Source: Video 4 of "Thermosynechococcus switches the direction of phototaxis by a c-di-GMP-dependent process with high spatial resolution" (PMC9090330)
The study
The authors film live cells of this rod-shaped, thermophilic cyanobacterium on a glass surface, light them from the side with LEDs of different colours, and test how light colour, photoreceptors, the second messenger c-di-GMP and type IV pili affect surface movement.

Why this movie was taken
It belongs to the tests of two LED colours applied together. Wild-type cells at 45°C, the normal growth temperature, are lit with green (530 nm peak) and blue (450 nm peak) light from the right side of the movie, turned on at time 0; the label "G+B ON" marks illumination. The related figure used 70 µmol m−2 s−1 per colour; the caption does not give the intensity for this movie. Single greyscale panel, ×10 objective; cells are seen by dim near-infrared light (850 nm), with no fluorescent marker. The dark rods are cells. Area 750 × 563 µm (about 1.2 µm per pixel). The printed clock, read as min:s, runs from -01:00 to 08:56, about 4 s per frame.

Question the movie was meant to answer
How do the position, movement and arrangement of the cells compare before and after the combined light is turned on, and does any movement have a direction relative to the light source?

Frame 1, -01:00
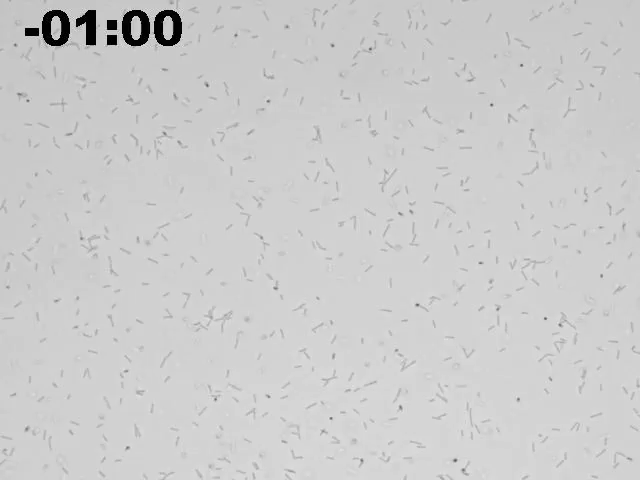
The cells are scattered singly over the glass as a sparse surface population, with no overall order before the actinic light comes on. Their long axes point in many directions, and only a few small groups touch or cross. Some rods are about twice the usual length and may be unseparated daughters. The darkest compact spots could be cells tilted or standing on a pole, though debris is possible.

From other work, each rod carries type IV pili at its poles. These filaments extend, attach and retract, pulling the cell over the surface, so direction depends on which pili are active and where. In this species, blue/green-sensing cyanobacteriochromes (the Ses proteins) adjust c-di-GMP: SesA makes it under blue light, while SesC favours breakdown under green. High c-di-GMP is known to promote cell aggregation.

Lateral green and blue light will therefore test how cells combine two colour signals, and whether they move toward the source, away from it, or without bias. The 850 nm imaging light probably drives little photosynthesis or photoreceptor signalling, so this minute serves as a near-dark baseline. One frame cannot show whether cells are moving, but they have neither gathered on one side nor formed large aggregates.

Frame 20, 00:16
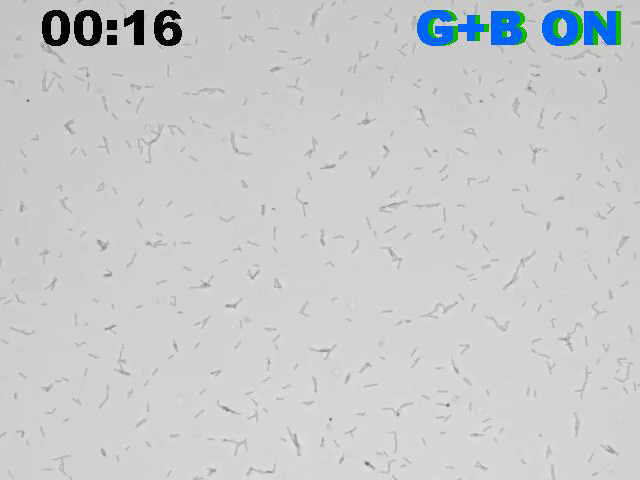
The cells were already motile in the near-dark: before illumination about half of the isolated rods shifted measurably within 4 s, with no preferred direction, while a minority held still. Active type IV pili probably drove this; there is no common drift. Most dark compact spots come and go, which supports tilted or pole-standing cells; one on the far side from the lamp never moves and is probably debris or a stuck cell.

The light brings an abrupt change. Throughout the dark minute about 18-37 such spots are present at a time, without decline; within 8 s of green and blue light only about 5 remain, so the standing cells have probably tipped flat. Over the same 16 s, cells join into V-shaped, branched or short end-to-end groups, and the share of cell area in groups doubles from about 20% to 43%. This is too fast for growth or new gene expression; flat cells may simply touch and hold one another, with pili pulling them together. Blue-driven c-di-GMP is an unlikely sole cause, because the study's green-only movie shows the same quick change and its blue-only movie only a weaker, slower grouping.

The population still spans the field, and groups do not yet move toward or away from the light.

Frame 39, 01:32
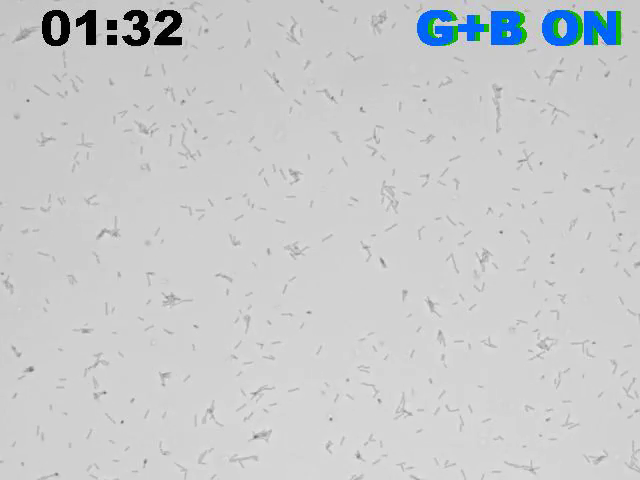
Most groups of cells are now creeping away from the light, so the population of groups has acquired a direction within about a minute and a half. Groups show no bias up to about 00:28; from roughly 00:30-00:40 a weak drift away appears, and by the end about nine in ten move that way, averaging near 0.5 µm/s. The lag after the first grouping suggests that sticking together and choosing a direction are separate steps.

The groups also tighten into star-shaped microclusters. One on the far side from the lamp starts as a few crossed rods, gains cells and keeps changing shape as its rods pivot. It shifts roughly 35-40 µm away from the lamp, about 0.5 µm/s, while one nearby barely moves. Fixed spots hold still, which rules out stage drift. Dark spots, scarce just after light onset, partly return, so cells are probably tilting upright again.

The slow, uneven travel fits rods tethered to one another while their pili pull with partly opposed forces. Rods also leave and change partners, so adhesion looks reversible. Blue-driven c-di-GMP synthesis could favour this sticking, but collisions between motile cells could also feed the groups.

Many single rods remain across the field in mixed orientations; those that move already step away from the lamp slightly more often than toward it (about 59%).

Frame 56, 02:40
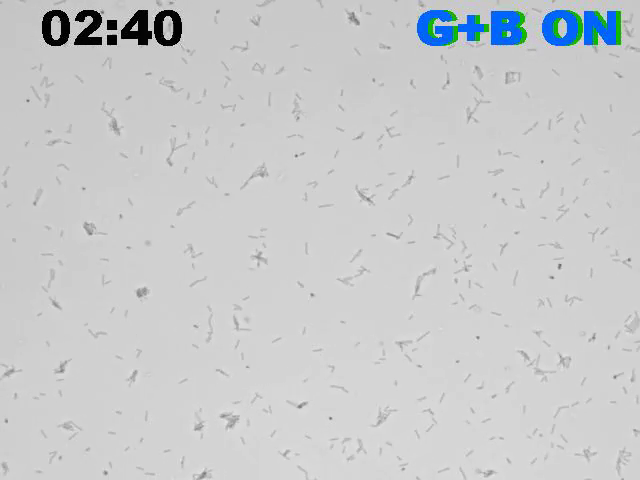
Microclusters keep travelling away from the lamp as a population: over 68 s about 86% of the tracked groups end farther from it, averaging about 0.4 µm/s. The group followed since the last note moves another 35 µm or so, still near 0.5 µm/s. A smaller group beside it covers a similar distance, and another farther from the lamp about 23 µm. A faint spot between them stays fixed, ruling out stage drift.

On the way, the followed group changes from a loose star with projecting rods into a compact, darker clump, probably as cells draw together and overlap or tilt upright. Tighter adhesion or pili pulling on neighbours could do this; blue-driven c-di-GMP remains plausible but untested here. Cohesion is uneven: a branched group nearer the lamp sheds rods and ends as a small star.

Many rods remain single and mixed in orientation, and the side nearest the lamp is not visibly emptied. They are not indifferent to the light, though: among isolated rods that move, about 65% of the 4 s steps lead away from the lamp, against an even split before illumination. The net drift of all isolated rods is smaller than that of groups, about 0.2 µm/s, partly because about half of them do not move over 4 s.

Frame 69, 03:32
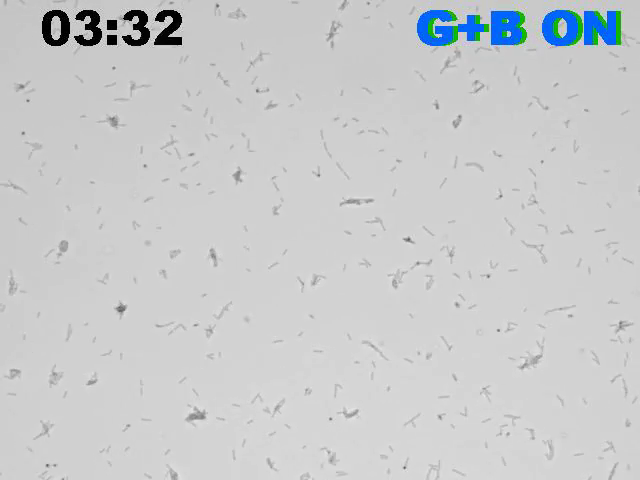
Microclusters keep moving away from the lamp while they merge and remodel, so grouping and directed travel are proceeding together. The followed clump covers about 25 µm in that direction (roughly 0.5 µm/s) and also drifts sideways. The smaller group below it moves nearly 50 µm, and a star to its upper right about 55 µm, close to 1 µm/s. A group near the upper left and one at the far edge make little net progress, so the bias is not shared equally; opposed pili or stronger surface attachment could hold these back.

Lower down, a larger group catches a slower, smaller neighbour, fuses with it and then tightens into one dark cluster. Unequal speeds can therefore feed aggregation through collision. The followed clump loosens into projecting rods before compacting again, so its earlier tightening was reversible, probably reflecting pivoting cells with changing pilus pull rather than fixed adhesion.

Many single rods remain across the field, including near the lamp. Those that move share the bias more weakly, taking about 61% of their steps away from the light.

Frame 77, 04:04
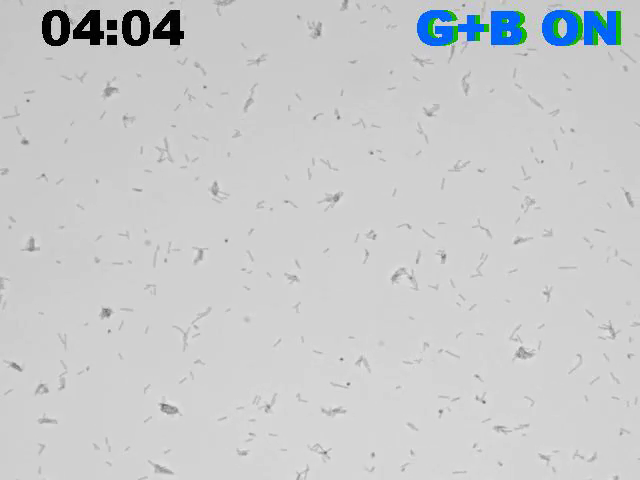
The microclusters keep heading away from the lamp, and joining up does not slow them: the dark cluster low in the field, probably the one produced by the recent fusion, covers about 32 µm (1 µm/s). The followed clump moves only about 17 µm and stays compact, while a group above and beyond it makes about 37 µm. Since the faint spots stay fixed, the cells are moving themselves. Cluster size alone therefore does not set speed; how well the members' pili pull together probably matters more.

Shape and heading remain flexible. A bundle of parallel rods near the centre splays into a star while travelling about 27 µm away from the light, and a branched group nearer the lamp condenses with little net travel. The upper-left group that had stalled now moves about 35 µm across the light axis, so it was not firmly anchored; its pilus activity may simply be poorly aligned with the light.

Many single rods persist, including toward the lamp. Nearly half of the isolated ones move within 4 s, and about 59% of those steps lead away from the light, a weaker bias than in the groups.

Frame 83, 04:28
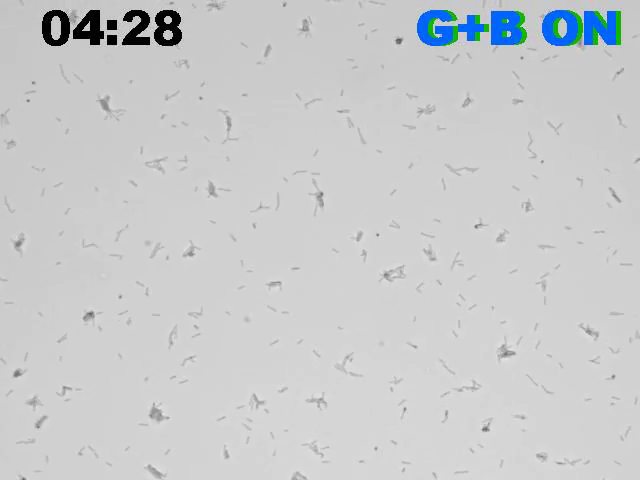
Microclusters are still moving away from the lamp, but in starts and stops. The followed clump barely moves for about 8 s, covers roughly 15 µm in the next 8 s while dark and compact, then slows. The dark low cluster does the reverse: it travels about 14 µm, mostly in the first 8-12 s, then stalls as rods splay from its edge. Because these phases differ between clusters, each group probably sets its own pace through how well its members' pili pull together; rods pulling outward could cause the stall, or merely accompany it. Two groups nearer the lamp still move 20-25 µm, while the upper-left group again travels mainly across the light axis.

Grouping remains reversible: a branched group below the followed clump stretches into a curved chain, then breaks into a smaller group and separate rods. Several single rods keep the same place and orientation throughout, so at least some ungrouped cells are inactive or stuck. The motile singles do respond to the light: about two thirds of their steps lead away from it.

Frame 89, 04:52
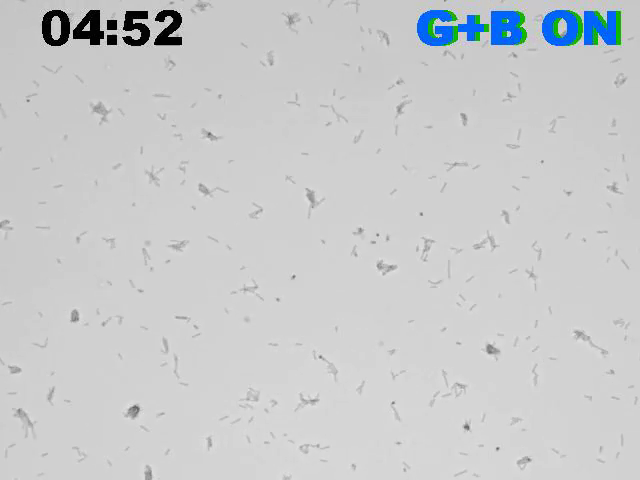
The microclusters are still pulling themselves away from the lamp, and the pauses seen earlier prove temporary. The dark low cluster resumes, covering about 28 µm (just over 1 µm/s) as its splayed rods draw in. It moves while rods still project, so splaying alone does not explain its earlier stall. A rod trailing on its lamp side is apparently left behind as the cluster compacts, which fits weak, reversible attachment. The followed clump waits about 8 s, advances roughly 12 µm over the next 8 s, then slows again; intermittent pilus coordination could produce this rhythm.

Clusters contract and extend independently: a branched group right of centre condenses with only about 10 µm of net travel, while one nearer the lamp stretches into a tail of rods. The upper-left group makes little progress. Compaction therefore does not by itself guarantee fast travel.

Many singles persist, even near the lamp. The bias is strongest in groups, about nine in ten of which end farther from the light, but motile singles share it, with about 62% of their steps leading away. Shared blue-driven c-di-GMP signalling could promote adhesion, but this movie does not measure it.

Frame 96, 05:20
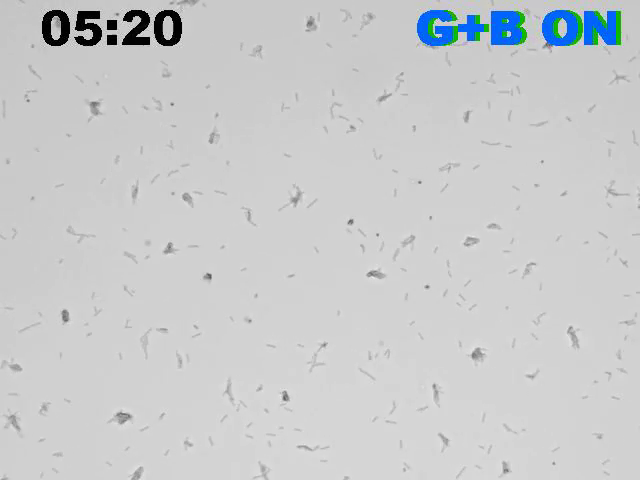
Microclusters keep pulling themselves away from the lamp, and their pace is not set by how big they are. A loose star left of centre crosses about 48 µm (1.7 µm/s) and tightens into a small dark clump, whereas the dark low cluster slows to about 12 µm and the followed clump makes only about 11 µm net. That sprint is an exception: across the field the largest groups average about 0.6 µm/s away from the light and the smallest about 0.3, with wide scatter. How well the members' pili agree probably matters more than their number. The upper-left group, now tighter, again makes little headway.

Contraction and travel are not locked in a fixed order. A branched group low near the centre waits about 8 s, then moves roughly 25 µm and compacts, while one right of centre advances early, then nearly halts once it is condensed. The group nearer the lamp that had stretched out a tail reels it in and moves on about 20 µm, consistent with pili drawing its rods together.

Three single rods right of centre stay in place throughout, supporting a stuck or inactive fraction, though one of them rocks slightly. Motile singles elsewhere still step away from the lamp slightly more often than toward it, about 59%.

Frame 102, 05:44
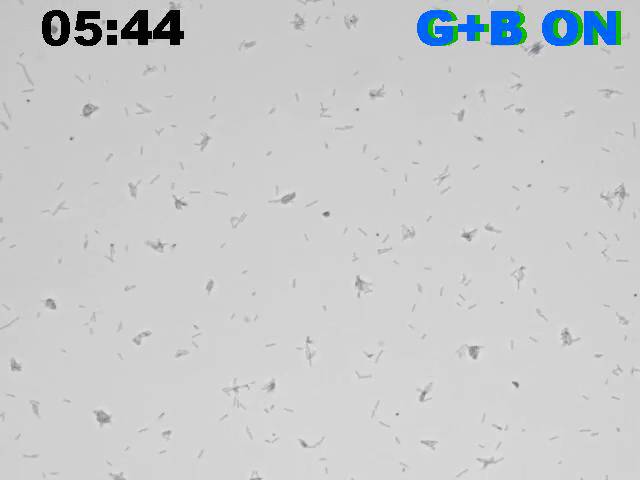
Most microclusters, more than four in five, are still hauling themselves away from the lamp, and individual clusters change pace from one moment to the next. The dark low cluster regains a fairly steady pace, about 23 µm (1 µm/s), while a small dark clump left of centre, the recent sprinter, opens into paler, flatter rods within 4-8 s and makes no net headway. Averaged over the field, small and large groups advance equally fast here, about 0.4 µm/s, so pace varies more within a cluster over time, probably with how well its members' pili are coordinated. A tiny compact group near the centre still covers roughly 28 µm.

Contraction again occurs without travel. Below that stalled clump, a stretched group links with neighbouring rods, then draws into one compact body almost on the spot, as expected if pili or contacts pull cells toward each other. A neighbouring group lower down does the opposite, spreading into an open, branched array.

Several isolated rods keep exactly their position and angle as clusters move, extending the evidence for an inactive or stuck fraction. The singles that do move keep a modest bias, about 59% of their steps leading away from the light.

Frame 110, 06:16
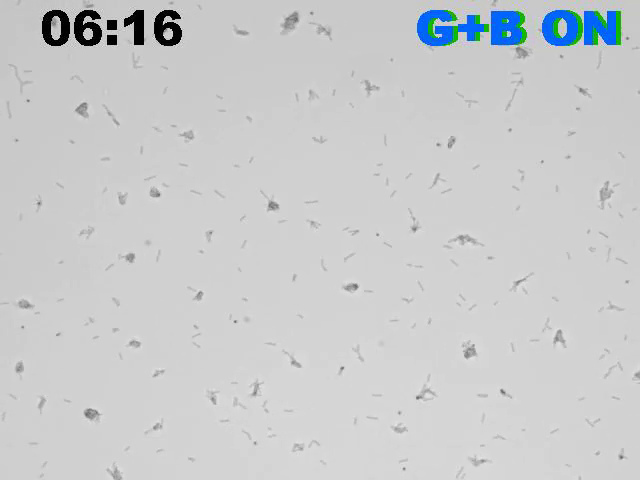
Microclusters continue to haul themselves away from the lamp in bouts, each on its own schedule. A compact clump far from the lamp waits about 4 s, then covers roughly 22 µm in 12 s (1.8 µm/s) and slows, loosening by the end. The dark low cluster makes nearly all of its 12 µm advance within about 8 s, then stalls. Left of centre, two groups each travel just over 30 µm (1 µm/s) as they condense; one uncovers a faint spot that stays put, so this is not stage drift.

Compaction and travel again separate: a small clump there darkens within 4 s without moving, then advances about 12 µm as it opens. Cells drawing together or tilting upright probably need different pilus pulls from those that move the group.

Contact does not at once produce a tight clump. Two groups right of centre join, then spread into a flat arc with little net travel, perhaps because their members pull in opposing directions.

Of three neighbouring rods, two keep their position and angle exactly while the third stays in place but pivots. Some singles are therefore fully stuck, and others may be held at one point yet still active.

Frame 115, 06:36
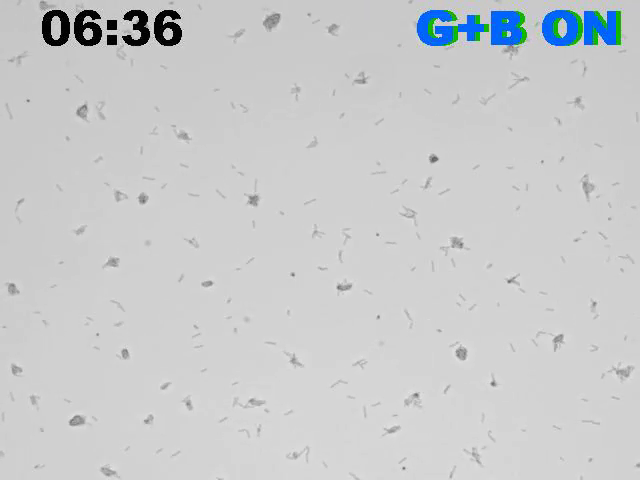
Microclusters keep pulling themselves away from the lamp, but about one group in five ends this interval no farther from it, so the bias does not hold at every step. Left of centre, a small clump creeps about 9 µm away, then after roughly 12 s jumps some 15 µm back toward the light; pili on opposing cells may have briefly won. Another group nearby sits almost still for 8 s, covers about 21 µm in the next 8 s (over 2.5 µm/s), then stops and opens into a star.

A third group travels about 21 µm at a fairly steady 1 µm/s while its rods fan out, so compaction is not needed for travel. The dark low cluster speeds up from about 0.5 to 1 µm/s.

The flat arc right of centre has now drawn into a tight clump while moving about 13 µm away from the light, so joining can lead to compaction after a delay, and the members can travel as they tighten. Of the three neighbouring rods, two again keep position and angle; the third stays nearby but swings to a new angle.

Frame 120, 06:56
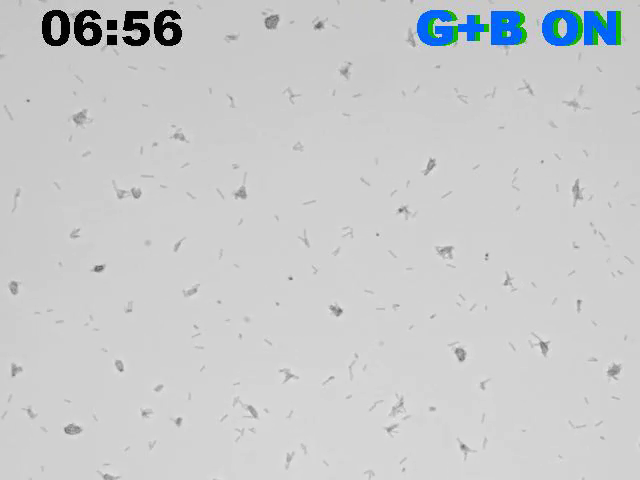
Microclusters still edge away from the lamp at an unchanged average pace of about 0.4 µm/s, and part of their motion now runs across the light axis. About nine in ten end farther from the light; several make 12-18 µm in that direction over 20 s (0.6-0.9 µm/s). A dark clump near the centre instead moves about 27 µm sideways and only 9 µm away. Many groups in the lower half veer to the same side, by about 5 µm on average, while those in the upper half veer to either side about equally. The faint spots stay fixed, so this is not stage drift. The light seems to bias the balance of pilus pulls without steering each step.

Two large dark clusters, one low and right of centre and one at the upper edge, barely move.

Unequal pace keeps bringing cells together. Left of centre, a clump closes on a nearly stationary neighbour, narrowing the gap. Another advances slowly toward a single rod, which probably tilts up into a dark spot beside it and then joins. A compact clump right of centre opens into rods while covering about 11 µm.

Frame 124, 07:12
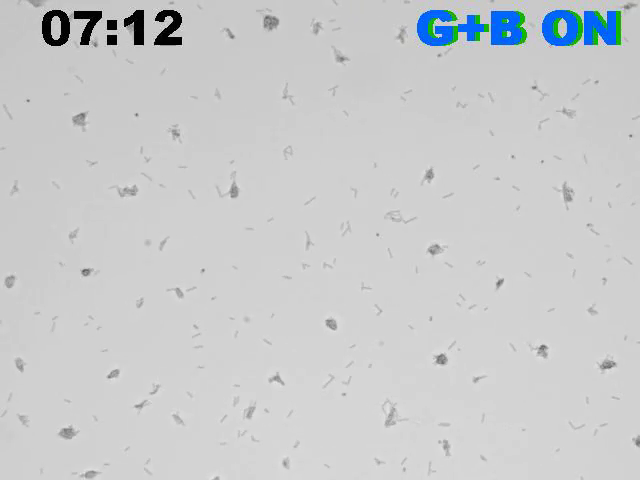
Cells keep rebalancing their pull, so a group can go from stalled to moving within seconds. The large dark cluster right of centre, nearly stationary in my last note, waits about 4 s more, then travels roughly 22 µm away from the lamp, peaking near 2.5 µm/s. It slides past a rod that never moves, so it was paused, not anchored. Its counterpart at the upper edge is still stalled.

The compact clump near the centre first moves across the light axis and slightly toward the lamp, then reverses and covers about 12 µm away from it in 8 s. A change in which cells' pili dominate could explain this.

Left of centre, the clump that was closing on its neighbour now touches it, and the two become one elongated group. Another group loosens into pale, flat rods.

Near the immobile rods, dark spots turn into lying rods, one into a V-shaped pair, within about 4 s. This supports tilted or pole-standing cells.

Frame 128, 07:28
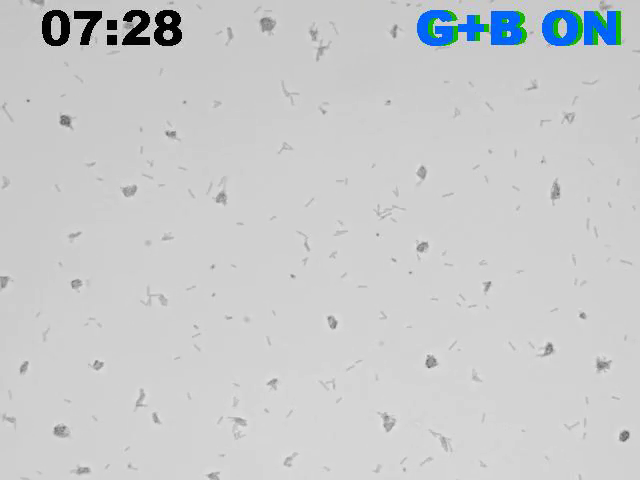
The microclusters keep pulling themselves away from the lamp, but unevenly: half of them make less than about 6 µm in 16 s, a quarter make 13 µm or more, and another quarter gain almost nothing or slip back. The pull still comes in bouts. The large cluster right of centre, which had just restarted, nearly pauses for 8 s, then covers about 11 µm in the next 8 s. The compact clump near the centre wavers and ends almost where it began, while a cluster nearer the lamp shifts slightly toward the light as its rods rearrange. Light therefore biases the balance of forces rather than each step.

Cohesion remains reversible. The elongated group left of centre, probably the recent fusion, condenses on the spot. Right of centre, one small group gathers into a dark body within 4 s, then spreads into pale, flat rods with little travel.

A single rod near the lamp becomes a dark spot within 4 s and lies flat again at nearly the same place about 8 s later. This strongly supports reversible tilting, perhaps on polar pili; neighbouring rods stay immobile.

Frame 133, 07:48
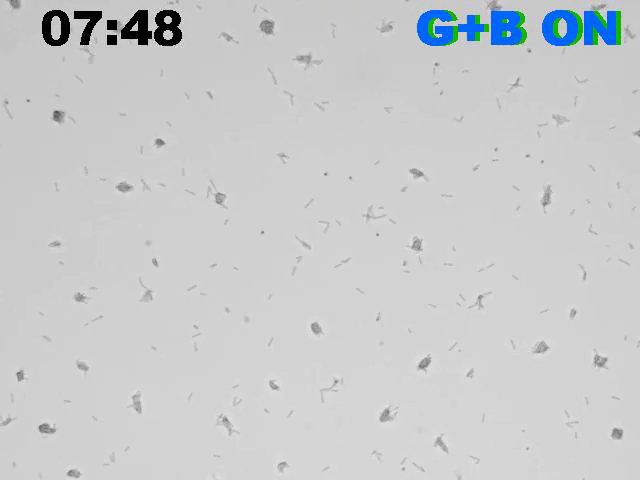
Some cells show their bias individually: a single rod left of centre, traced through small steps, moves about 27 µm away from the lamp (1.3 µm/s). It tilts into a dark spot for one time point, then lies flat again. It is not alone, since roughly two thirds of the steps of moving singles lead away from the light. A nearby rod-like cell or pair wanders and ends almost where it began. Of three neighbours, two never move and the third stays put but swings through tens of degrees, so singles are a mixed population of travelling, tethered and stuck cells.

Microclusters typically make 2-12 µm away from the light in 20 s. One left of centre lurches about 12 µm toward the lamp in 4 s, then swings across the axis and back, as if dominance shifted between opposed pili. Its lower neighbour advances roughly 15 µm in 8 s, then nearly stalls as it loosens.

Low on the left, a small group catches a slower, branched one and they join into one body, again showing unequal speeds feeding aggregation. The large cluster at the upper edge remains stalled.

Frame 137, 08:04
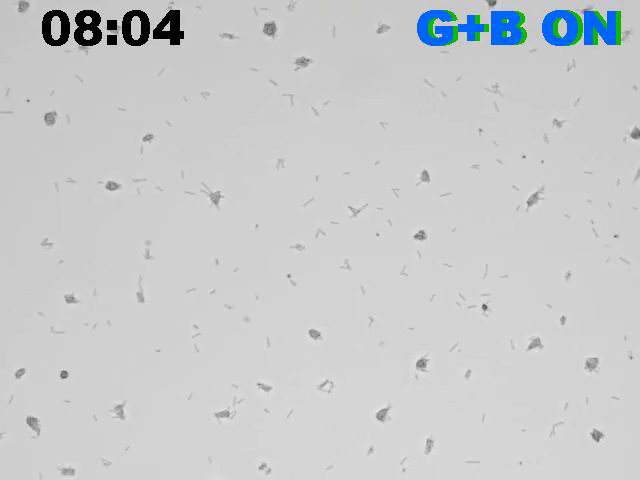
Most microclusters continue away from the lamp in bouts, and a few oppose it. Low on the left, a pale group holds still for 4 s, then covers about 21 µm (1.7 µm/s) and ends as a round dark body. The dark cluster at the lower lamp-side corner makes about 23 µm at a steadier pace. Right of centre, a clump instead creeps some 10 µm toward the light in small, consistent steps, so light biases pilus pulls without dictating every group's heading. The upper-edge cluster remains stalled.

Near the immobile rods, a branched group draws into a dark spot by 8 s, loosens 4 s later, then darkens again at almost the same place. Cells there probably tilt upright and lie back while still attached, showing that shape can cycle within seconds without transport. By contrast, a bent chain nearer the lamp travels about 14 µm in 8 s, then slows as it becomes a compact star.

Low near the centre, rods link into a small closed loop with little travel, consistent with flexible contacts between cells.

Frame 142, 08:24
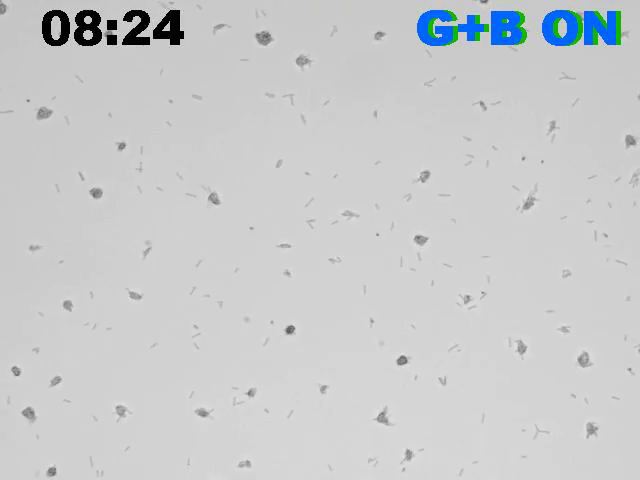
Most microclusters keep pulling themselves away from the lamp in independent bouts, and several now travel fastest as they compact. Right of centre, a star with projecting rods hardly advances for 12 s, then covers about 20 µm in 8 s (peaking near 3.5 µm/s) while drawing into a dark, round body. A clump in the upper left also accelerates as it condenses, making about 32 µm. Nearby, though, a small group, probably two cells, moves about 29 µm and opens into a V, so compaction may help coordinate pili but is not required.

The group beside the immobile rods again alternates between a dark spot and flatter rods, but now shifts about 20 µm away from light: the cycling can accompany transport as well as occur in place. The closed loop low near the centre contracts almost on the spot, as expected if flexible contacts let cells draw together.

One upper cluster moves partly across the light axis; its neighbour remains stalled. The bias still acts unevenly among groups.

